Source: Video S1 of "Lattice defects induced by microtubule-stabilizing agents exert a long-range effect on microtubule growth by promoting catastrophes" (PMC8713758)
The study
The authors grow microtubules from purified tubulin on glass, without cells, and test whether defects in the microtubule wall, made with microtubule-stabilizing drugs, affect how the plus end grows. One of their tests is to cut single microtubules with a laser.

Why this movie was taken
It is the control for the cutting experiments, with no stabilizing drug present. A dynamic microtubule grows from a stable GMPCPP seed held on the glass, in 15 µM tubulin with 3% rhodamine-tubulin and 20 nM mCherry-EB3, a protein that marks growing ends. Both fluorescent labels appear in the same channel, shown in grey. Methylcellulose makes the solution viscous to dampen fluctuations. A pulsed 532 nm laser cuts the microtubule at a randomly chosen site. Single panel, TIRF microscopy, one frame per second, 100 ms exposure, clock from 0 to 178 s. Labels: # seed, + plus end, - minus end, ! moment and site of the cut. Scale bar 2 µm.

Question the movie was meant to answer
After a drug-free microtubule is cut, what happens to the two pieces and to their old and new ends?

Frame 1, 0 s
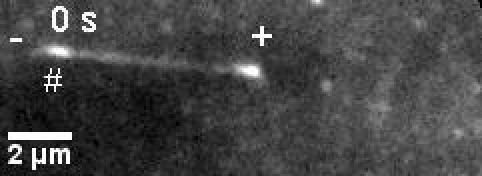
A microtubule is a hollow tube of αβ-tubulin dimers, and here one is being built from purified parts. The GMPCPP seed, whose nucleotide is barely hydrolysed, gives tubulin a stable template. Dimers carrying GTP add mainly at the plus end and hydrolyse their GTP after incorporation, so a growing tip carries a short stabilizing cap while the older wall behind it is GDP-tubulin, held in place but prone to depolymerize if exposed. EB3 prefers the cap's nucleotide state, so its comet reports both where the cap is and that the end is probably growing.

At this moment the microtubule is intact. About 6 µm of dim, continuous lattice links the bright seed to a plus end carrying a strong EB3 accumulation that fades back toward the seed, as expected for a cap maturing behind a growing tip. Because both labels share a channel, the seed's brightness probably reflects denser tubulin labelling, not a cap. A single frame cannot show growth itself, and any minus-end extension beyond the seed is too short and faint to judge.

The laser will expose wall that has lost its cap, creating a new plus end on the seed-attached piece and a new minus end on the outer piece. The test is whether each end shrinks, holds or regrows without a drug.

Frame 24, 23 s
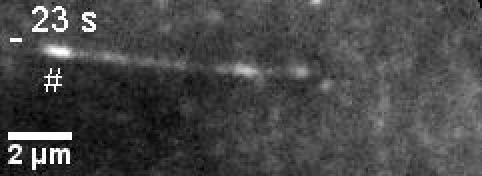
The plus end is growing, so this microtubule was actively polymerizing before any cut. Its tip moves steadily outward by about 1.5 µm in 23 s, nearly 4 µm/min, which means roughly 100 dimers joining per second if the tube has about 13 protofilaments. A compact EB3 comet travels with the tip. Its brightness varies, but it is never lost, consistent with a stabilizing cap continually renewed by GTP-tubulin while older subunits behind it hydrolyse their nucleotide.

The comet has separated from a second bright patch that stays near the tip's starting position. Part of the signal I first read as one EB3 accumulation fading rearward was therefore this stationary patch. The shared channel cannot identify it: it could be retained EB3, denser labelled tubulin, or a stretch lying closer to the glass and so better lit by TIRF. It does not by itself show a wall defect.

The seed-side lattice shows no shortening, and no cut has been made yet.

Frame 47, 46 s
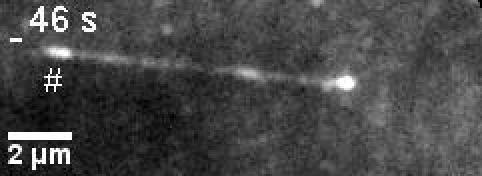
The plus end is still growing, and its cap still renews itself as it advances. The EB3 comet moves another 1.4 µm or so in 23 s, at nearly the same speed as before, with no pause or shortening, so the lattice is now about 9 µm long and still uncut.

The growing tip changes shape on the way. Fainter signal first lies ahead of the comet at an angle. Near 34 s the end looks dim and bent, and by 38 s EB3 is a compact, much brighter spot on a straight tip. Probably a flexible, perhaps tapered end was swinging and then settled nearer the glass, where TIRF excites it more strongly; a real gain in EB3 sites is also possible. If that forward signal was microtubule, my earlier note placed the true tip slightly too far back.

The stationary patch has stayed put throughout, which argues against leftover cap, since EB sites in other studies mature within seconds.

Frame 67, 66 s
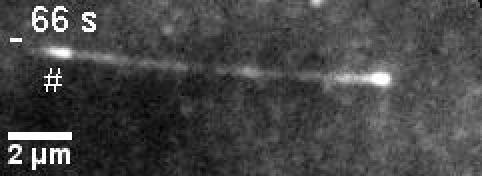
The plus end keeps polymerizing without a pause, adding about 1.1 µm in 20 s (roughly 3.3 µm/min, slightly slower than before). The lattice beyond the seed is now about 10 µm long. The EB3 comet stays at the advancing tip, so the cap is still being renewed; it looks more spread out around 53 s, then compact again, with no break in growth.

The newly built wall stays brighter than the older lattice, and this stretch lengthens to about 2 µm because its rear edge stays put while the tip advances. A cap that simply matured would lose EB3 from the rear and keep a roughly constant length. More likely, this segment lies closer to the glass and is better lit by TIRF, though slow EB3 loss could contribute.

The older mid-lattice patch fades as the outer microtubule swings slightly, which also suits a height effect. The dim gap on its seed side probably has the same cause: no cut is marked, and neither flanking segment shortens.

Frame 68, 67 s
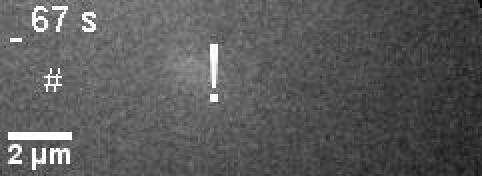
The laser is fired at the microtubule in this second, at a site about 4.5 µm beyond the seed. This wall was already in place when the movie began, so it is over a minute old and should be almost entirely GDP-tubulin, far behind the EB3-marked cap.

If the cut is complete, it leaves a seed-attached piece of about 4.5 µm ending in an uncapped new plus end, and an outer piece of about 5.5 µm with a new minus end and the old, capped plus end. In earlier cutting experiments with pure tubulin, new plus ends usually shrank at once, while new minus ends tended to be more stable.

Nothing here shows either response yet. The seed, lattice and comet all vanish together, and even the stable GMPCPP seed could not dissolve in a second, so this is lost fluorescence imaging during the laser exposure, not depolymerization. The next frames must show whether the wall was severed.

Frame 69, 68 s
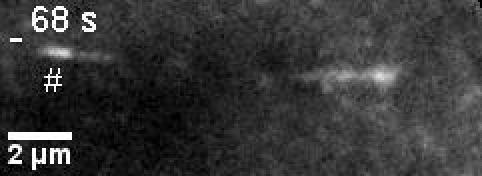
The microtubule now appears to be severed, and its old plus end has kept its cap. A seed-attached stub reaches only about 1.2 µm past the seed, while a separate outer piece about 3 µm long carries a bright EB3 comet close to where the tip was before the cut. The cap therefore survived losing its connection to the seed, although one frame cannot show whether that end is still growing. The outer piece has not diffused away, probably because methylcellulose slows it.

The gap is nearly 6 µm wide. From the cut site, about 3 µm is missing on the seed side and 2.5 µm on the outer side. Uncapped GDP-lattice usually depolymerizes at a few tenths of a micrometre per second, so shrinkage alone is unlikely to explain this in about a second. Probably the laser bleached or destroyed nearby wall, or the freed ends swung out of the TIRF field; the older lattice was already dim. The visible edges are therefore not necessarily the true new ends, and how those ends behave remains open.

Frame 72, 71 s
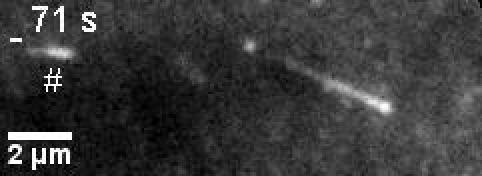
The outer piece is now clearly free and keeps its capped plus end, while the seed has lost its visible stub. Between 70 and 71 s the outer piece turns by about 25° like a stiff rod, proving it is no longer tied to the seed, and EB3 stays concentrated at its old plus end. Three seconds and a rotation are too little to measure growth.

A compact spot lies exactly in line with this rod, near the authors' new minus-end mark. If it is that end, perhaps with bound EB3, the piece is about 5 µm long; most of the 2.5 µm I called missing was then just dim, probably bleached by the laser, and the minus end has not collapsed.

The stub's visible edge holds about 1.3 µm from the seed until 69 s, draws in slightly by 70 s, and is gone by 71 s, stopping at the GMPCPP seed. An edge that first holds and then vanishes suggests that it was at first only the limit of bleaching, and that depolymerization starting at the unseen cut end reached it about 3 s later. That would mean roughly 1 µm/s, fast for GDP-lattice, so tilting out of TIRF may contribute. Faint signal now beyond the seed's minus side may be a short lattice extension.

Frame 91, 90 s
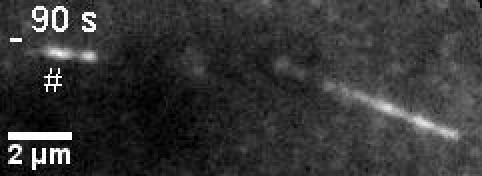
The seed-attached piece has started over: its lost lattice is regrowing from the GMPCPP seed. The seed's plus end stays bare until about 80 s, then extends by about 0.7 µm in 10 s (roughly 4 µm/min, the pre-cut speed) with a bright spot, probably an EB3 comet, at the new tip. Growth restarting at the seed edge supports true depolymerization of the uncapped stub, rather than tilting, and the intact seed offers tubulin a fresh template.

The free piece grows at both ends. From 71 to 87 s its old plus end advances about 0.6 µm, slower than before. Its new minus end also moves outward, by about 0.5 µm: the compact spot draws out into a bright segment whose inner edge, next to a dark stretch of old wall, stays fixed while its outer edge advances at roughly 2 µm/min. The two ends move in opposite directions, so this is not sliding. Probably fresh, unbleached tubulin is being added to the cut end. In other reconstitutions too, minus ends grow, more slowly than plus ends, and carry EB3 (PMC7018511).

Between 87 and 90 s the piece jumps about 1.5 µm lengthwise. Spot and tip move together at nearly constant length, so this is sliding, not growth, and confirms the spot belongs to the rod. EB3 is less concentrated at the plus tip by 90 s, so the cap may be weakening, or the end is lifting off the glass.

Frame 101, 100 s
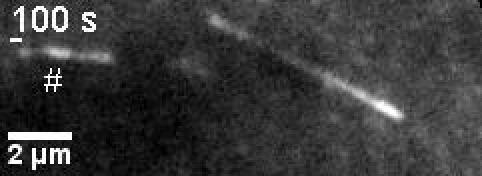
The free piece is still polymerizing, so the earlier hint of a weakening cap was wrong: EB3 is concentrated at its old plus end again by 92 s. End to end the piece lengthens by about 0.6 µm, to nearly 7 µm. The dark stretch of old wall beside the new minus end travels with the rod and serves as a landmark for dividing this gain: it now lies about 1.6 µm from the minus tip, up from 1.2–1.3 µm at 90 s and about 0.6 µm just after the cut. Half or more of the gain is therefore minus-end growth, still near 2 µm/min, and the brighter segment outside the landmark is probably wall built since the cut.

After 95 s the piece slides about 2 µm lengthwise, minus end leading, which is transport of an untethered rod. Its bright-to-dim boundary stays put in the field while the lattice moves through it, so the dim middle reflects height or illumination, not damaged wall.

The seed's regrown plus end adds about 0.4 µm by 95 s, then nearly stalls. By 100 s its comet has faded, suggesting a thinner cap, though it has not shortened. A short extension with a faint spot is now clearer at the seed's minus end.

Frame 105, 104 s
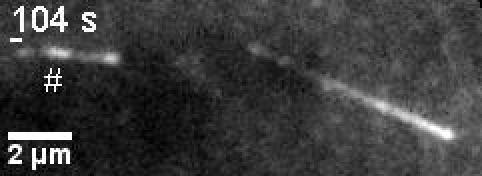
Both plus ends are polymerizing again. The regrown plus end on the seed has resumed, advancing about 0.2 µm in 4 s (roughly 3 µm/min). Its tip spot, faint until 102 s, is compact and bright from 103 s, probably EB3 on a renewed cap. The near-stall I reported was therefore a brief slowdown, not the start of catastrophe.

The free piece reverses its slide: it moves about 1.5 µm with its old plus end leading, mostly between 101 and 102 s. With no motors present, thermal diffusion or flow probably moves it. It also lengthens from about 6.7 to 7.0 µm, consistent with continued plus-end growth, though this gain is small and cannot be assigned to one end. EB3 looks more spread out during the slide, but the tip is bright again by 104 s.

The bright-to-dim boundary again stays put while lattice passes through it, strengthening the height or illumination explanation. The segment at the new minus end travels with the rod, dimmer but not shorter, so this cut end is still holding.

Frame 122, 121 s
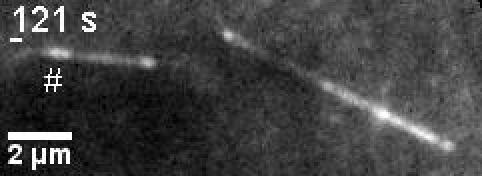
The seed's regrown plus end now polymerizes without another stall, adding about 1.2 µm in 17 s (roughly 4 µm/min), its speed before the cut. Its EB3 comet weakens around 110–115 s yet growth continues, and by 121 s the comet is compact and bright again. A dimmer comet alone therefore does not signal catastrophe.

The free piece lengthens from about 7.0 to 8.1 µm. It slides back about 0.5 µm by 107 s, but most of the lengthening follows, with both tips ending farther out. Measured from the dark stretch of old wall that travels with the rod, the old plus end supplies most of the gain, at about 3.4 µm/min, faster than just after the cut. The new minus end adds only about 0.2 µm: it is still growing, but has slowed to roughly 0.6 µm/min. EB3 at the plus tip is weaker than at 104 s, while the spot at the minus tip sharpens by 121 s.

A bright mid-rod spot barely moves while lattice slides past, so it probably marks close glass contact, not a feature of the wall. The faint extension at the seed's minus end now looks bent, probably swinging freely.

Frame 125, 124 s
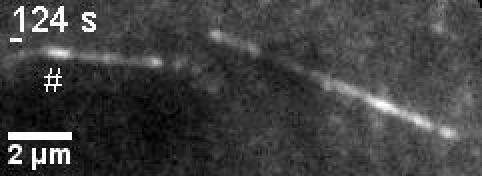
Both plus ends keep growing, and neither piece shows catastrophe. The seed's regrown plus end adds about 0.2 µm in 3 s, its usual rate, with EB3 still at the tip. Faint specks lie ahead of it, but they are discontinuous and cannot be called new lattice.

The free piece lengthens by only about 0.15 µm. That fits continued addition at its old plus end, though it is close to the measurement limit. The rod pivots by about 3–4° and slides a few tenths of a micrometre, first plus end leading, then back, probably by thermal motion. EB3 at that tip is bright and compact at 122–123 s and dimmer by 124 s, so the weak comet at 121 s did not mean a failing cap.

The bright mid-rod spot again stays nearly fixed along the rod's path while the lattice slides, supporting close glass contact. The new minus end loses some spot brightness but no length, so it is still stable almost a minute after the cut.

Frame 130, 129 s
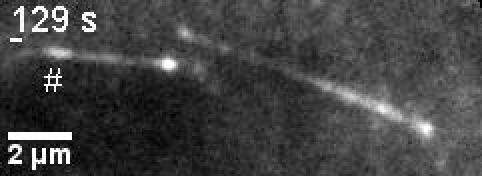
The seed's regrown plus end keeps polymerizing, with a much stronger signal at its tip. It adds about 0.4 µm in 5 s (over 4 µm/min, close to its usual rate), while its comet brightens to rival the seed, mainly from 127 s. The seed itself does not brighten, so this is a change at the tip. The brightening begins as the tip reaches the edge of a faint, stationary deposit around the laser site, which was not seen before the cut; a similar deposit forms at the laser site in the study's other cutting movies. The tip may therefore be held closer to the glass or overlap stuck label there, so a larger EB3-marked cap is only one possible reading. The two faint specks ahead belong to this deposit and are not new lattice.

The free piece gains about 0.2 µm, consistent with slow net growth but unassignable to one end over so short a time. After a small move plus end first, it slides nearly 1 µm minus end leading, again past the fixed mid-rod spot. Its plus-end EB3 dims at 126–128 s, then recovers. The new minus end passes within about 1.1 µm of the seed's comet, but the pieces remain separate and neither shrinks.

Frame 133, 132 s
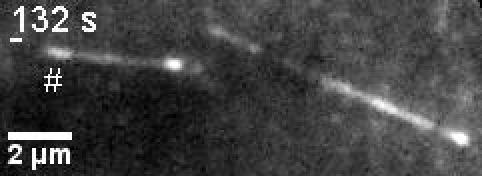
Both plus ends are still polymerizing, 65 s after the cut. The seed's regrown plus end adds nearly 0.2 µm in 3 s, its usual rate, behind a persistently bright EB3 comet. The free piece gains about 0.25 µm, which growth at its old plus end alone could supply. Its EB3 dims at 130 s, then is bright and compact by 132 s, so that cap persists.

The free rod slides roughly 1 µm plus end leading, reversing its last slide, as thermal motion of an untethered filament would. The mid-rod spot again stays put, but the brighter 1.6–1.7 µm at the new minus end travels with the rod, including its inner edge. That segment therefore belongs to the lattice, as expected of unbleached wall added at the cut end.

The seed's old minus end has probably shrunk back. Its faint extension, visible in every recent second as at least 1 µm of bent lattice, is still there at 130 s and gone to the seed by 131 s. Loss at 1 µm/s or more resembles the stub's collapse after the cut, so depolymerization fits. The extension was mobile, however, and may instead have swung out of the TIRF field.

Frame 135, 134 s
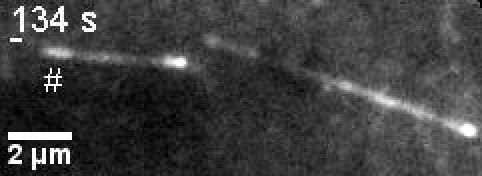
Both plus ends keep growing, and neither side of the cut shows catastrophe. The seed's regrown plus end adds about 0.1 µm in 2 s, roughly its usual rate. Its EB3 comet stays bright and looks slightly longer as the tip advances, consistent with a robust cap, though so small a change is not firm evidence. The faint speck just ahead still does not move.

The free piece gains about 0.1 µm, near the measurement limit but in line with continued plus-end addition. EB3 stays compact and bright at that tip. The dim break behind it at 132 s fills in by 133 s, so the wall there was not severed.

The rod slides a few tenths of a micrometre minus end first, then back, and pivots about 5°, as expected of an untethered filament. The mid-rod spot again stays nearly fixed. The segment at the new minus end follows both slides and holds its 1.7 µm length, strengthening the view that it belongs to the lattice; the cut end is still not shrinking.

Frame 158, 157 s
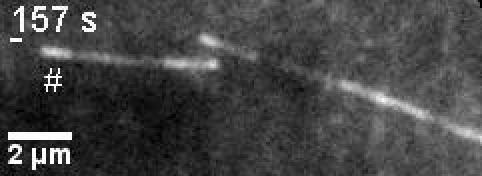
Both cut ends have survived and gained wall by 90 s after severing. The seed's regrown plus end adds about 1 µm in 23 s, but unevenly: it almost stalls from about 135 to 141 s, creeps on until about 148 s, then returns to about 4 µm/min. EB3 signal persists at the tip through the slowdown. The stall happens while the tip crosses the stationary deposit at the laser site and ends once it has passed, so stuck debris or damaged surface may have hindered it, though chance cannot be excluded. The bright stretch behind the tip lengthens to nearly 1.7 µm with its rear edge fixed, and much of it overlies this deposit, so most of it is not cap; close glass contact or stuck label is likelier.

The free piece is at least 9.4 µm long at 142 s, up from about 8.9 µm, consistent with continued plus-end growth. That tip then leaves the field, so its later fate is unseen. The new minus end slides back and forth with the rod; it still creeps outward, by 0.1–0.2 µm, and the spot at its tip brightens from about 145 s, consistent with EB3 on a slowly growing end. By 157 s the seed's plus end has passed alongside it, about 0.8 µm away, without rejoining.

The extension at the seed's minus end has not come back into view, which favours true shrinkage at 131 s over swinging.

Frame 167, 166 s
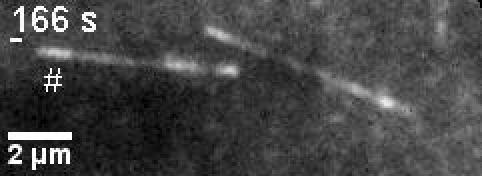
The free piece has probably gone into catastrophe at its old plus end, almost 100 s after the cut. Until 164 s its lattice still runs out of the field, at least 9.5 µm from the new minus end. At 165 s the end has come back into view about 8.9 µm from it, without an EB3 comet, and by 166 s only about 7 µm remains visible, tapering faintly to its end. Sliding cannot explain this, because the minus end shifts only slightly toward the plus side. Losing nearly 2 µm in the last second is faster than shrinkage usually reported, so lifting out of TIRF may contribute. The bright spot near the visible end is the fixed mid-rod contact, not an EB3 cap. The new minus end and its bright segment do not shorten.

The seed's regrown plus end adds about 0.6 µm (roughly 4 µm/min). Its compact EB3 comet moves ahead of the stationary bright patch at the laser site, leaving a dim gap, which confirms that much of the earlier 1.7 µm stretch was not cap.

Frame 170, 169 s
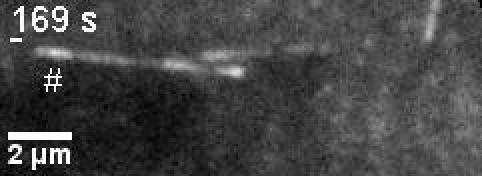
The free piece is in catastrophe: its old plus end has lost its cap and the lattice is depolymerizing without rescue. Its visible length falls from about 7.0 µm at 166 s to 6.2, 4.5 and roughly 3.9 µm in successive seconds, and no EB3 comet marks the retreating end. The fixed mid-rod contact spot vanishes as that end passes, and the lattice beyond does not reappear, so true shrinkage now explains the loss better than the lifting I allowed for. About 1 µm/s is still unusually fast, and the faint far end makes each length approximate.

Between 168 and 169 s the shortened rod swings by about 25°, probably because it is freer to rotate and has lost its glass contact. The bright segment at the new minus end slides and turns with it, dimmer by 169 s but with no clear loss from that end.

Only about 0.8 µm away, in the same tubulin, the seed's regrown plus end adds about 0.2 µm (roughly 4 µm/min) behind a bright EB3 comet. Catastrophe is therefore local to one end, as expected for loss of its cap.

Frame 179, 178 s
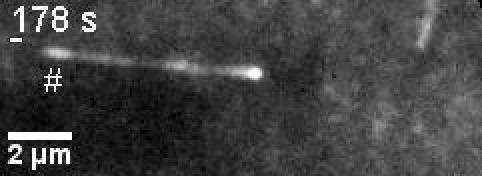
The free piece is lost completely, apparently because depolymerization from its old plus end runs to the finish without rescue. About 3.9 µm long at 169 s, it is down to roughly 2.2 µm by 170 s, then shortens more slowly, to about 1.6 µm at 172 s and 1 µm at 173 s, while its new minus end stays nearly in place. The slowdown, to about 0.4 µm/s, comes when only about 2.2 µm is left, close to the length added at the new minus end since the cut. That newer wall may peel more slowly, but it did not stop the shrinkage, and the overlap with the seed's microtubule makes these lengths uncertain. By 174 s only a faint spur beside that microtubule might be a remnant, and it fades soon after; so short a fragment could also have diffused away.

The seed's plus end adds almost 0.6 µm in 9 s (nearly 4 µm/min), behind an EB3 comet that is very bright by 178 s. It makes no sudden jump in length, so the pieces did not join end to end.

In this single drug-free example, then, the new plus end shrank to the seed and regrew, the new minus end did not shrink but grew slowly, and the old plus end kept growing until a late catastrophe.

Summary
A microtubule persists only while its growing end keeps a stabilizing cap, because the older GDP-tubulin wall behind depolymerizes once exposed. From 0 to 66 s the plus end grew at roughly 3.5–4 µm/min from its GMPCPP seed, carrying an EB3 comet. The laser cut old wall about 4.5 µm beyond the seed at 67 s. The seed-attached piece lost its lattice back to the seed by 71 s; the intact seed then templated regrowth from about 80 s. This new microtubule grew at nearly the old rate apart from brief slowdowns, one of them where it crossed the laser site (about 135–148 s), and reached about 6 µm by 178 s.

The freed piece grew at both ends while sliding and pivoting, probably by thermal motion, and passed 9 µm. Its capped old plus end grew at about half its former speed for the first 30 s, then at about 3.4 µm/min. Its new minus end added about 1.6 µm between 71 and 164 s, at roughly 2 µm/min until about 100 s and 0.5 µm/min after. At about 165 s the old plus end underwent catastrophe, and the piece had essentially gone by 174 s.

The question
The movie answers for one microtubule. The new plus end shrank to the seed (68–71 s) and growth restarted there (80–90 s). The new minus end did not shrink but grew slowly (71–164 s), as minus ends do in other reconstitutions (PMC7018511, PMC10450741). The old plus end survived cutting and kept growing, with EB3 at its tip (104, 134 s), until late catastrophe (164–174 s). The seed's old minus end carried a faint extension that disappeared by 131 s and did not return, probably by shrinking.

The weakest point is the stub's loss: laser bleaching and lattice leaving the TIRF field blur 67–71 s. However, its average rate, about 1 µm/s, resembles the later catastrophe, which favours true depolymerization. One microtubule cannot show how often each outcome occurs.

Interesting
1. The new minus end grew fast at first, then about four times slower after 100 s, without shrinking. The change is clear; its cause is not. A slow drift in end structure or EB3 occupancy is possible. Tracking many cut minus ends, with EB3 and tubulin in separate channels, would show whether it is general.

2. The seed stayed bare for about 9 s before regrowth. This could reflect a barrier to starting a new end on the template, or simply undetectably short growth. The delay is fairly clear; its cause is a guess. Measuring delays over many cuts and tubulin concentrations, with label-free interference imaging, would test it.

3. The free piece's old plus end failed while the younger plus end nearby kept growing. End age might raise catastrophe risk, as reported in vitro (PMC5079405), but chance or contact loss could explain one event. Comparing catastrophe times with end age in many cut and uncut microtubules would distinguish them.

